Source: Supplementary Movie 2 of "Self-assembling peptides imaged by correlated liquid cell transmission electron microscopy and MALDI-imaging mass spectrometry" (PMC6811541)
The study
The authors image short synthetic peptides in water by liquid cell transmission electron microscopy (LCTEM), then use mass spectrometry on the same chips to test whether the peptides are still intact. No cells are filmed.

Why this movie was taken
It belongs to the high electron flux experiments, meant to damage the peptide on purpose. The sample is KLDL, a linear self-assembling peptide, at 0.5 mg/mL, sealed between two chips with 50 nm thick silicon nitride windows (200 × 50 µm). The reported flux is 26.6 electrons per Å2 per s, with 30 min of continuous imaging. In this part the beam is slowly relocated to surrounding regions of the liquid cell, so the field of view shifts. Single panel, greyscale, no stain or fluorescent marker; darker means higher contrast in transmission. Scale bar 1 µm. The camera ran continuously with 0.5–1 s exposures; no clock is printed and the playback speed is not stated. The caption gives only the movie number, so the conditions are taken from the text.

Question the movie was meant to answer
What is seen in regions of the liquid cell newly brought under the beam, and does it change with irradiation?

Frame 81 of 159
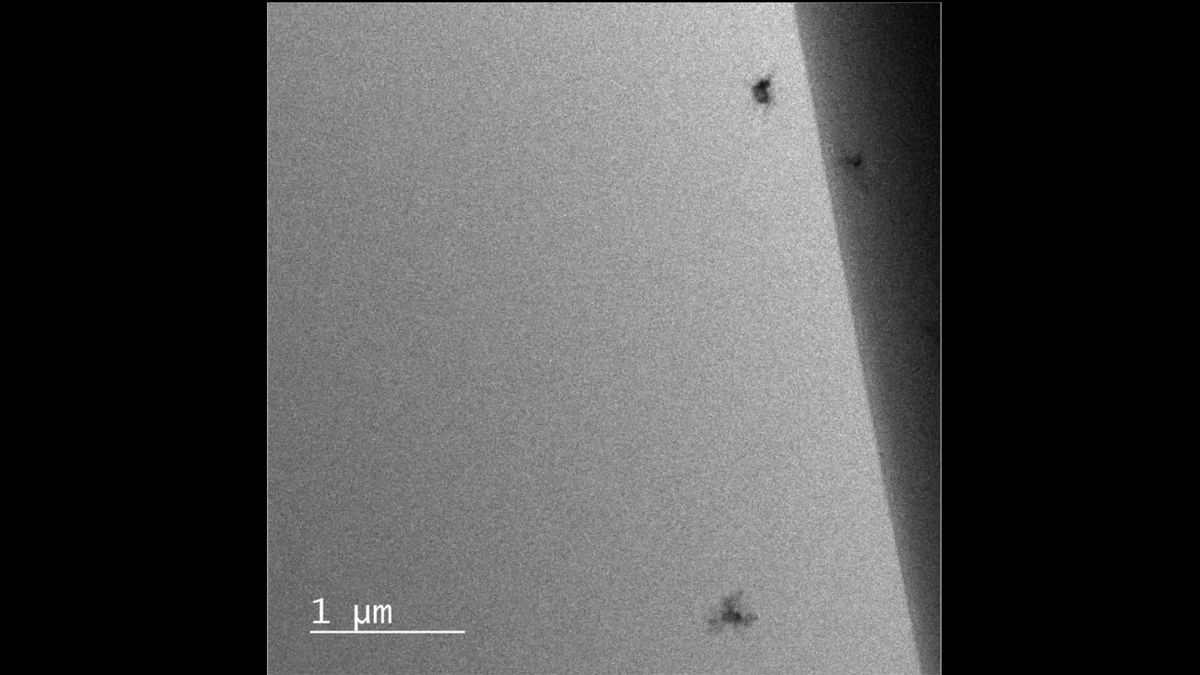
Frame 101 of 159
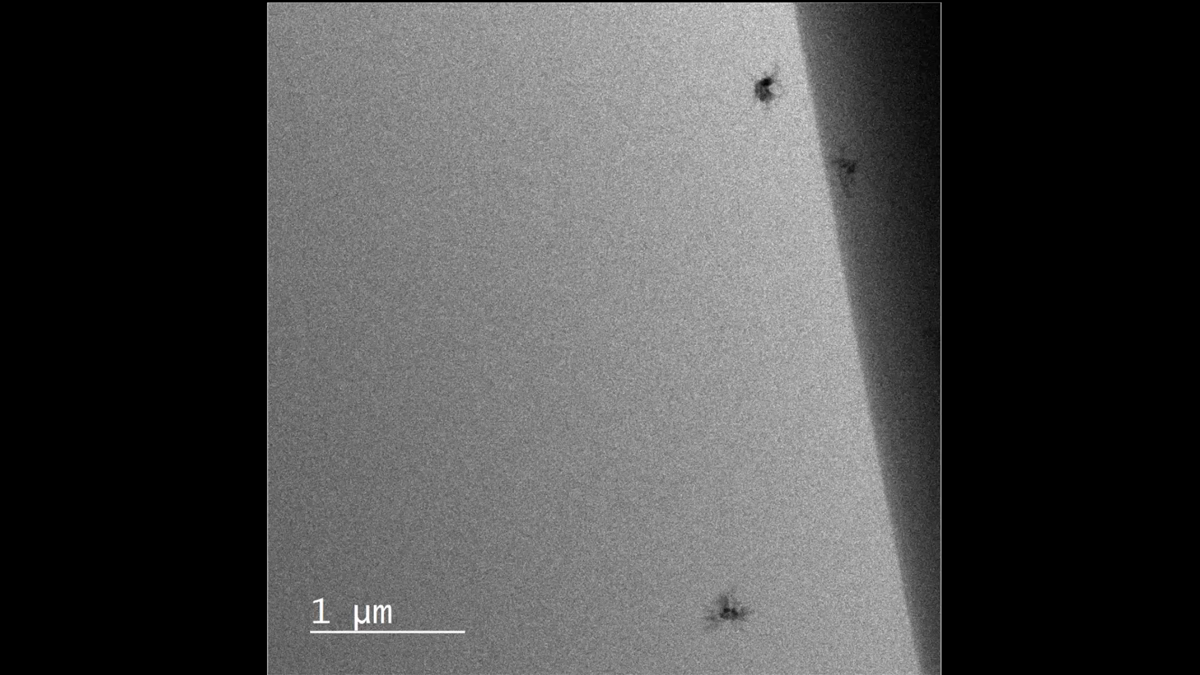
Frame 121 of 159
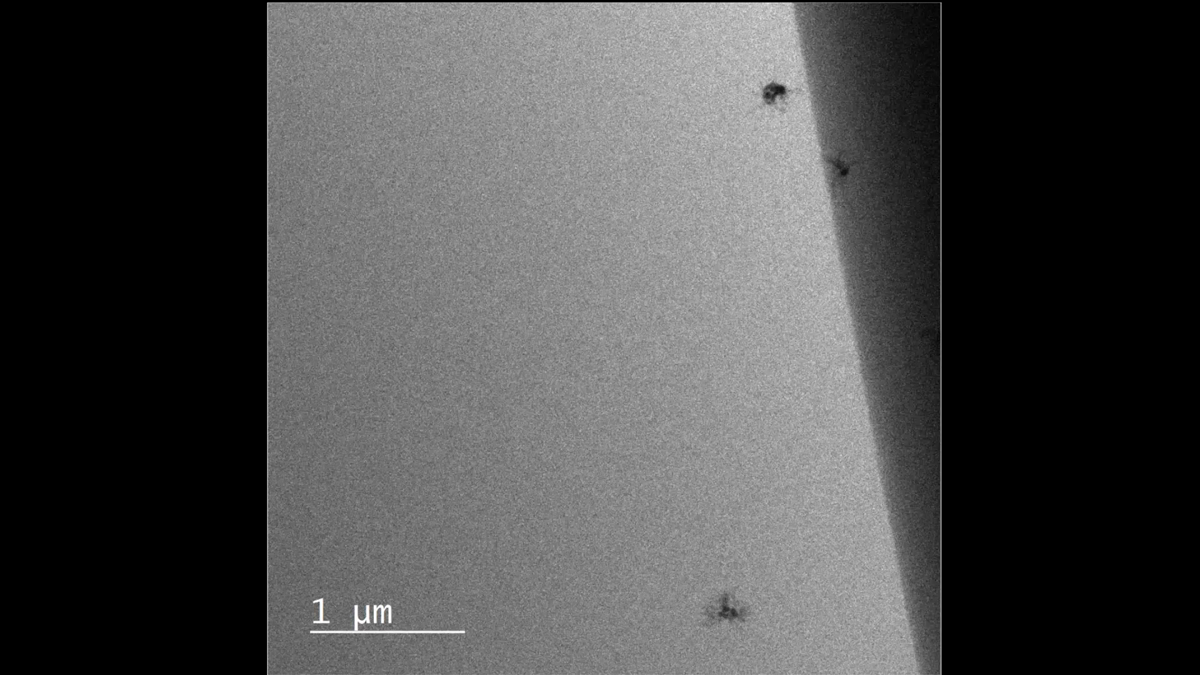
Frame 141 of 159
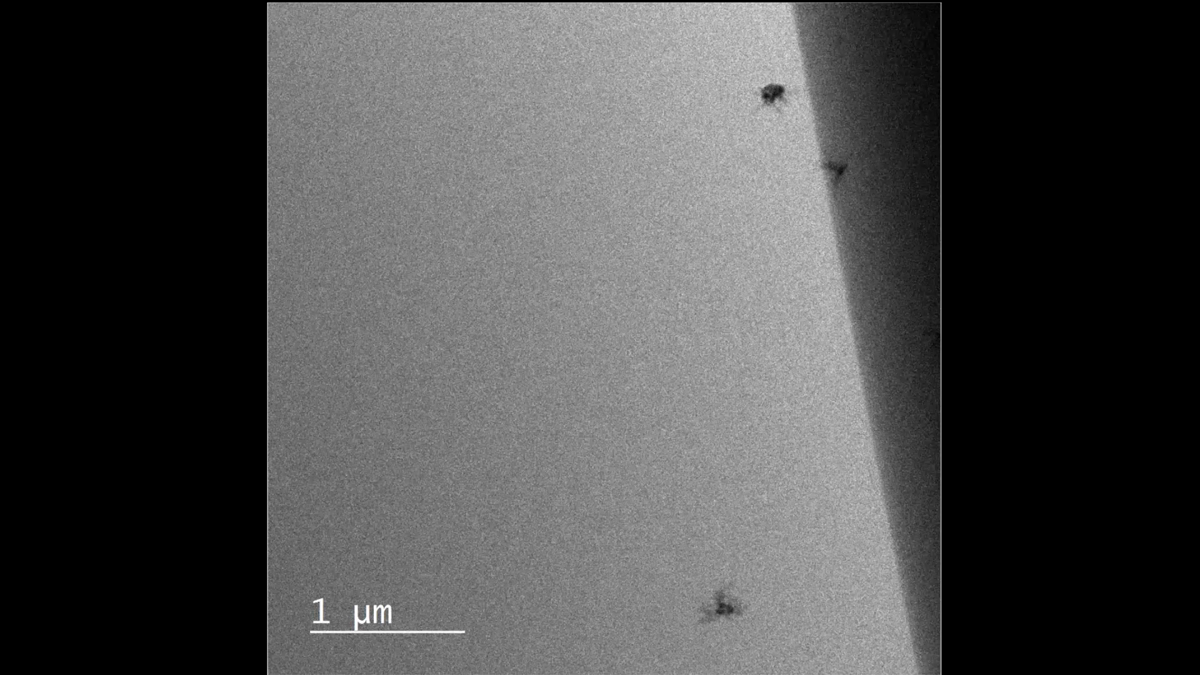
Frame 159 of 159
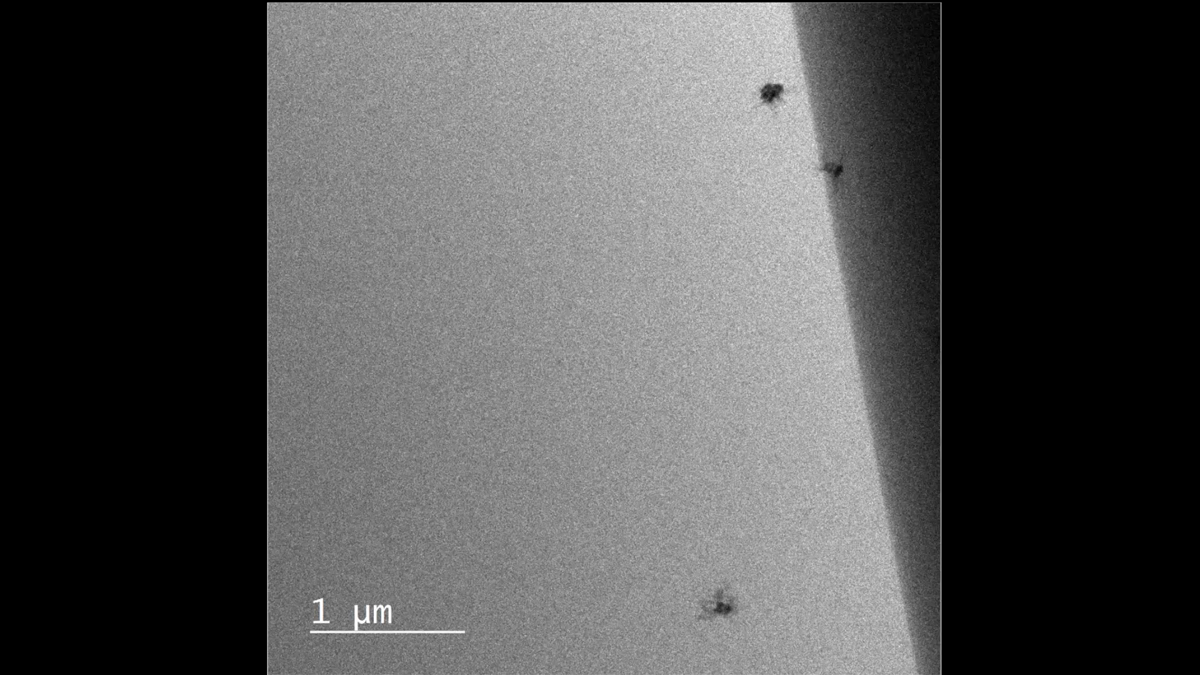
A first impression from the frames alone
Open aggregate loses its arms while its core and the neighbouring compact aggregate persist. Frames: the arms are broad and grey around frames 81-86 and thin and pale by 149-159. The notes measured nearly half of arm contrast lost, against only about a tenth in the core, and the lobed aggregate stays sharp. Knowledge: radicals from water can cut or crosslink peptides. Inference: erosion may depend on how open the assembly is, with solvent-exposed fibrils cut away while packed cores resist or are stabilised by crosslinks. If so, visible persistence reports packing rather than chemical integrity, which is the ambiguity the mass spectrometry addresses. No control at another flux exists here, and arms folding over the core could mimic part of the loss.

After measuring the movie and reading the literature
One loose peptide clump thins under the beam
Under intense electron irradiation, one of 27 clumps measured, a loose branched one, shrank and lost about a fifth to a quarter of its darkness, mostly from its arms, while a denser neighbour contracted but kept nearly all of its own; nothing shows why.

KLDL peptide was irradiated hard enough to destroy its intact mass signal, and the dark clumps are suspected by the authors to be aggregates of fragments. The claim is that a loose, three-armed clump is eaten from its arms while dense material survives. The loss is real but seen in 1 of 27 aggregates measured, and the packing explanation failed the tests available.

From frame 82 to 159 the clump's integrated contrast falls 24.5±1.5%, its optical density 25.1±1.5% and its area 32%. Contrast beyond 14 px nearly halves; the centre loses about 9%, matching the first reader. Blank discs and display gain are flat, and blur does not change the total. Against this, the clump read 304-341 while the stage moved and 345-373 just afterwards, so about 10% depends on position or focus and the loss could be as small as 10-20%.

Folding alone does not fit. Contracting the early image by the observed amount with mass conserved predicts a 9% linear loss and a 9% core gain; the clump lost 21% and its core lost 9%. No assumed black level restores conservation. The compact neighbour does behave like conserved contraction: area falls 15%, optical density changes -1.5±1.1%, and the core darkens. No departing fragment was detected.

The general inference is not supported. A third clump in the same frames, also branched, lost only 6.5±2.1%. In Movie 1, 17 particles range from -8% to +29%, 13 of them gaining, with no significant dependence on circularity, mean contrast or area; three more are unchanged. In this movie's first field, apparent 20% drops disappear once frames before a display and field shift are removed, though an early real loss cannot be ruled out.

What is seen is contraction plus loss of scattering from one aggregate. What is untested is the cause: there is no clock, beam-off interval, scavenger or second flux, and the dark material is unidentified. Radical cutting and protective cross-linking remain inferences.

The paper reports formation and chemical loss, not later erosion; Figs. 5 and 6 and Supplementary Figs. 9 and 19 do not show it. The nearest paper opened, PMC11681318, reports vesicles dissolving from the outside inward in water vapour, with projected contrast as the mass measure, but gaining contrast in bulk liquid. What remains new is a single peptide example in liquid. Many open and compact clumps at known dose, with scavenger and beam-off intervals, would decide it.

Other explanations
1. Contraction, folding or rotation with mass conserved. FOR: radius of gyration falls 17%, arms reshape, the compact neighbour does this (OD -1.5%, core gain). AGAINST for the open clump: OD should be conserved and the core should gain; neither holds at any black level tried. Contributes; alone about 0.15. 2. Focus, height, position or display drift. FOR: about 10% change across the stage move; in the first field, early drops of about 20% in two aggregates coincide with a display and field shift. AGAINST: no stage move within frames 82-159, blur-insensitive totals, flat gain and blank discs, neighbours lose only 2-7%. About 0.17. 3. Uniform recession of all exposed surface. FOR: the open clump has more edge per area (4πA/P² 0.39 against 0.64). AGAINST: edge loss per perimeter differs (1.49 against 0.78 px) and the compact one conserves OD. A sub-case of material loss, not excluded. 4. Arms detaching whole by charging or flow. FOR: aggregates move. AGAINST: gradual decline; no dark spot above 0.017 contrast (about 3.5 times the local noise of 0.005) in 5-frame averages sampled 48-110 px away. Fast or very faint fragments would be missed. About 0.08.

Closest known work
PMC11681318 (opened), the nearest: liquid-phase TEM of PEG-b-PS vesicles. Same: loss of projected contrast read as mass loss, dissolution from the outside inward, falling area, access to the interior discussed. Differs: block copolymer at 0.6 e-/Å2/s; outside-in dissolution was in water vapour (about 61% mass loss), whereas in bulk liquid vesicles gained contrast and particles attributed to cross-linked fragments formed. What is left as new: one beam-formed peptide aggregate in liquid losing outer material while a neighbour does not. PMC6811541 (source, opened): formation and loss of intact mass signal only. PMC8415330 and PMC8589985: found, not opened. No report of loose against compact peptide aggregates was found; searches covered open titles and abstracts only.

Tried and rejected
Raw -20% for the compact neighbour came from the window edge entering its background ring; a left-side ring gave -6 to -7% linear and -1.5 to -2.8% OD. First field of Movie 2: over all frames the lower-left aggregate reads -19.5% raw (-12.7±2.0% gain-corrected, with an unreliable early edge tracker) and the edge aggregate -21.7±1.8%; from frame 24 on they read -2.0±2.5% and -4.0±1.7%. The early drop coincides with a display and field shift, so I treat it as artefact, but a real early loss is not excluded. The upper and rod-like ones change by -3.6±2.5% and -1.1±5.7%. Openness against loss in Movie 1: no significant relation. Fragment search: nothing found; no injected-spot test was run, so sensitivity is stated only against local noise. Repeated frames (about 48-57) lie outside the interval used.

